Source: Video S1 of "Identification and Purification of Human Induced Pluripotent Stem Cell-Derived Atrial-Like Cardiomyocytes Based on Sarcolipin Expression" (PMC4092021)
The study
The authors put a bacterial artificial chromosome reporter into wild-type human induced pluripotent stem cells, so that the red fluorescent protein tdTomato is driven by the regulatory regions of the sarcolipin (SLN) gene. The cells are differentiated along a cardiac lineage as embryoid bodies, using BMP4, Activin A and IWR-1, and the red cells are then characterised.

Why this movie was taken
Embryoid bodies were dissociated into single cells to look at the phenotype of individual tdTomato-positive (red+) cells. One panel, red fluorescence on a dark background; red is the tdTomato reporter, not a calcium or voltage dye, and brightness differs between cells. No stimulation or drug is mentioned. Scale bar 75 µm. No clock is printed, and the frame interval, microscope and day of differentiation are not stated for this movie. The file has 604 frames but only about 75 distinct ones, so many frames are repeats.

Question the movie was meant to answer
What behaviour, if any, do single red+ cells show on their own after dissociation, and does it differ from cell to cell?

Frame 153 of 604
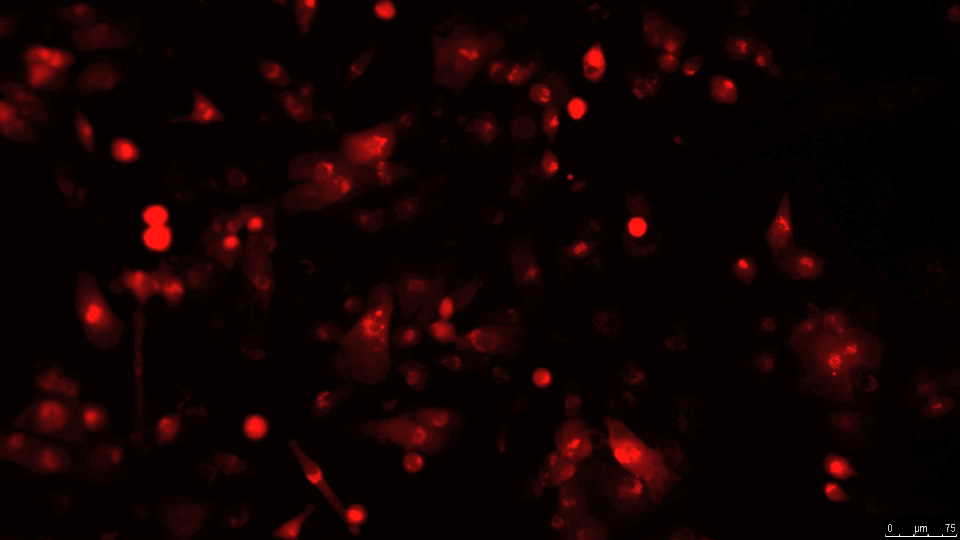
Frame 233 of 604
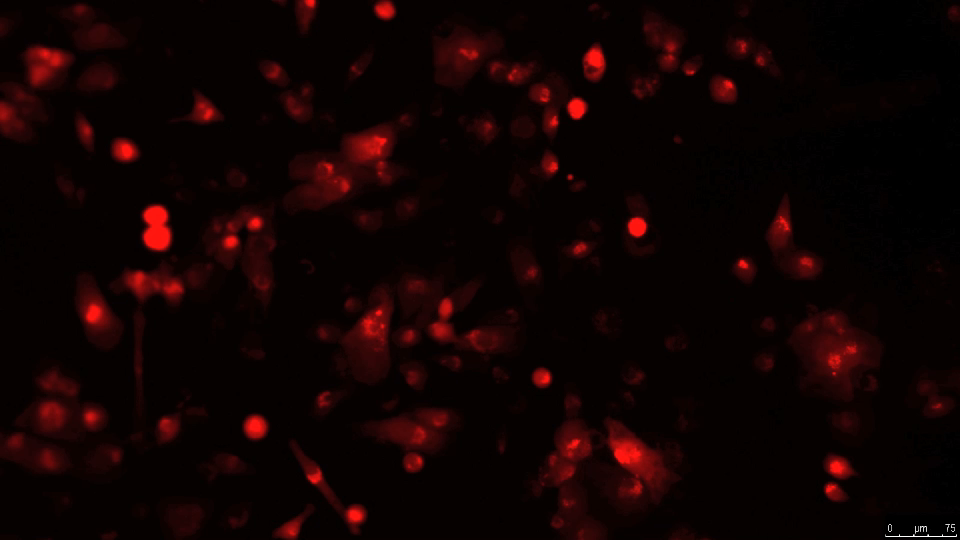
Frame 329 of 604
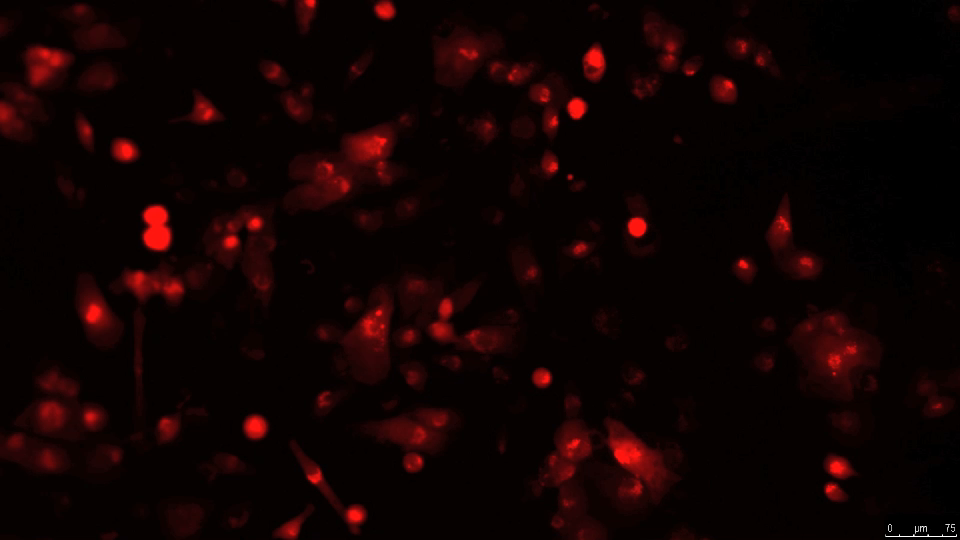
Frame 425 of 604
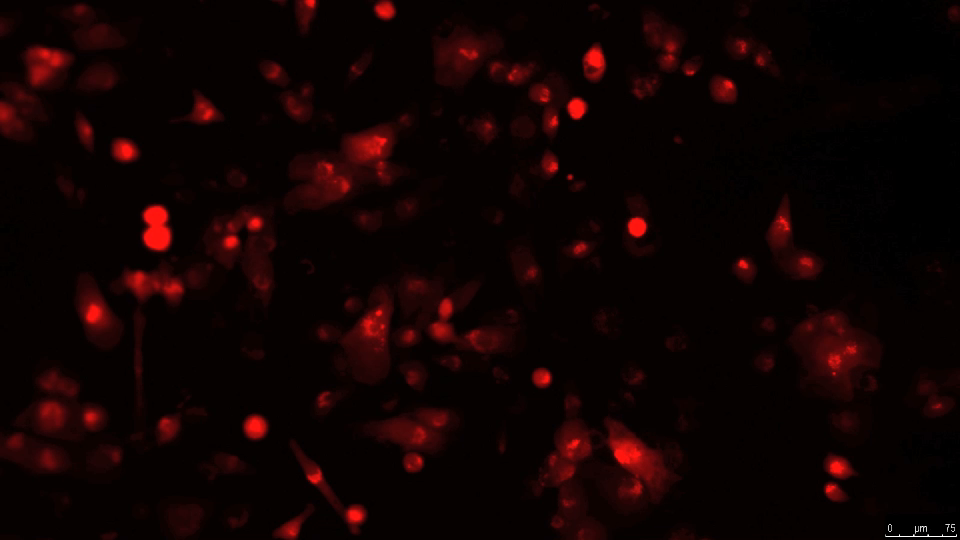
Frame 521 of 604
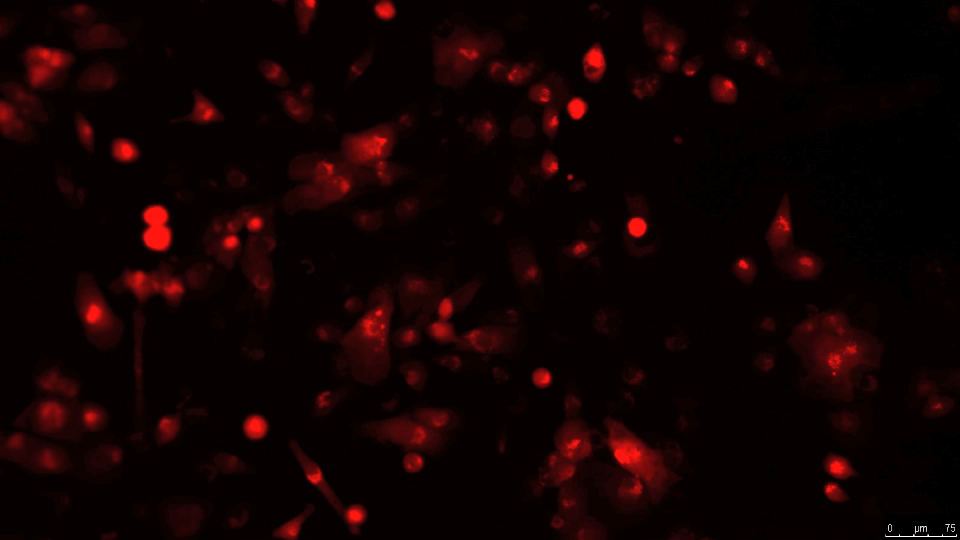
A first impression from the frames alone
Fixed phase offset between patch and cluster, but which leads is ambiguous. The patch edge is already inward at frames 153 and 593, when the cluster is at or near rest, whereas at frame 25 the cluster is displaced and the patch moves less than half a micrometre. The two therefore keep the same period with an offset. My notes read this as the patch leading. With only about 2.4 images per cycle, however, a faster true rhythm could alias to the same period with the order of phases reversed, so the patch could be lagging. A real offset would fit slow conduction through sparse contacts, or delayed uptake of mechanical tension.

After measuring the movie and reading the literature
Heart-cell groups beat together but out of step
In one dish of lab-grown human heart cells, groups that share one rhythm do not all move at once: the central cluster moves about one seventh of a beat out of step with a flat patch, probably after it, but whether it contracts late or is pulled late is unknown.

What cannot be settled comes first. The movie has no clock, voltage or calcium signal, and there is no second movie. The cause of the offset and its length in seconds are therefore untested. Two tests did not support a firm reading: contraction is not reliably faster than relaxation (25 of 42 groups, median ratio 1.04), and a passive tension filter of the right-hand neighbour explains the cluster's motion as well as a pure delay (R2 0.976 vs 0.966).

What is seen is solid. The movie holds 75 usable images, each repeated for 8 file frames. Moving red cells share one apparent rhythm of 2.405 images per beat, and folding on it explains 62-66% of motion against 11% for shuffled images. At frame 25 the central cluster is 0.93 µm from rest while the patch edge is at rest; at frames 153 and 593 the patch edge is displaced by 0.96 and 0.61 µm while the cluster is at rest. The offset is about 0.13-0.17 cycle in 5 of 5 overlapping windows or by harmonics, with the same fitted frequency in both regions. This concerns one cluster and one patch. Across the field, 12 of 46 cell groups are late, 9 of them in both halves of the movie.

The refuter proposed by the first reader, simultaneous onset with different durations, is not supported: half-rise, peak and half-fall all shift, and late groups do not have longer pulses (0.233 vs 0.225 cycle, p 0.35). Coarse sampling still blurs onset by about 0.05-0.08 cycle.

Which moves first is an inference. In file order at the simplest rate, motion starts abruptly and fades slowly, and onsets are tighter than relaxations across 46 groups (weaker by median deviation, P 0.90-0.97). That favours the patch first, at about 75%.

Why is open. Late activation (about 45%) and delayed tension or drag (about 40%) are nearly level. The cluster's larger displacement (1.15 µm against 0.57 and 0.63 µm for neighbours) favours activation; the filter fit does not. There is no planar wave or row dependence, and brightness does not predict delay. Slow conduction is not demonstrated.

The source paper uses the video only to say red cells beat; none of its four figures plots motion or phase. Nearest is PMC7511828, where stem-cell heart sheets contract from multiple sites with varied intervals. What remains new is one unmeasured instance in a sparse reporter culture: real, but of a known kind.

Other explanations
1. Delayed uptake of mechanical tension or passive drag: about 40%, not separable here. For: filtered right neighbour fits R2 0.976 (pure shift 0.966); the cluster moves towards an earlier big cell. Against: cluster displacement exceeds both measured neighbours; the big cell's motion predicts it poorly by filter or shift (R2 0.62, 0.58), although that cell's region mixes motions.
2. Order reversed by aliasing (cluster first; true rate 0.584 + n cycles per image): about 25%, a question of order that cuts across the causes. For: rate and lag alone allow it; the velocity-ratio test is undecided. Against: onset/relaxation spread and abrupt start.
3. Simultaneous onset, different durations (the stated refuter): about 8%. Against: half-rise differs by 0.12-0.14 and durations are close; 12 late and 34 other groups have similar duration (0.233 vs 0.225, p 0.35). For: the cluster's foot may begin earlier than its half-rise, and sampling is coarse.
4. Row-scan delay or planar wave: under 5%. Rise phase vs row rho -0.17, p 0.29; planar R2 0.07, below the 0.14 permutation bound. A weak rise of phase difference with distance exists (rho 0.13, p 0.0002 on non-independent pairs), so local spread is not excluded.
5. Independent oscillators: under 3%. Same fitted frequency, stable lag.
6. Reporter brightness (red-high vs red-low): no link to onset (rho 0.03, p 0.87). Brighter groups have weakly shorter pulses (rho -0.29, -0.32; p 0.05, 0.03, uncorrected), and smaller-amplitude groups tend to be later (rho -0.35, p 0.016), which fits drag or noise as well as late activation.

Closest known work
Nearest: PMC7511828 (opened, matching passages). In hiPSC-cardiomyocyte sheets, excitation spreads one way but contraction starts at multiple sites with varied excitation-contraction intervals, and some regions may be passively stretched. Same: one rhythm, site-to-site mechanical offsets not ordered by distance, active and passive causes both possible. Differs: dense sheet, electrodes, adequate time resolution.
PMC3123623 (opened, matching passages): cardiomyocytes joined by fibroblasts synchronise with delays of about 0.7-6 ms through one fibroblast and 11 ms through two. Same: islands coupled with delay. Differs: electrical recording and small networks.
PMC8178324 and PMC8313529 (not opened, abstract openings only): synchronised cardiomyocyte clusters; mechanical communication between spheroids.
Left as new: only that one sparse SLN-reporter culture shows such an offset, about 0.13-0.17 cycle, unmeasured in the source paper.

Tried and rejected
Rejected: drift, bleaching, repeated frames; row-scan delay and planar wave; brightness as predictor of delay; different durations as the main source. Undecided: velocity-ratio time arrow; passive filter versus pure delay. Could not be run: voltage or calcium delay, true rate, conduction speed, second movie. Withdrawn: my earlier statement that drag was clearly less likely.

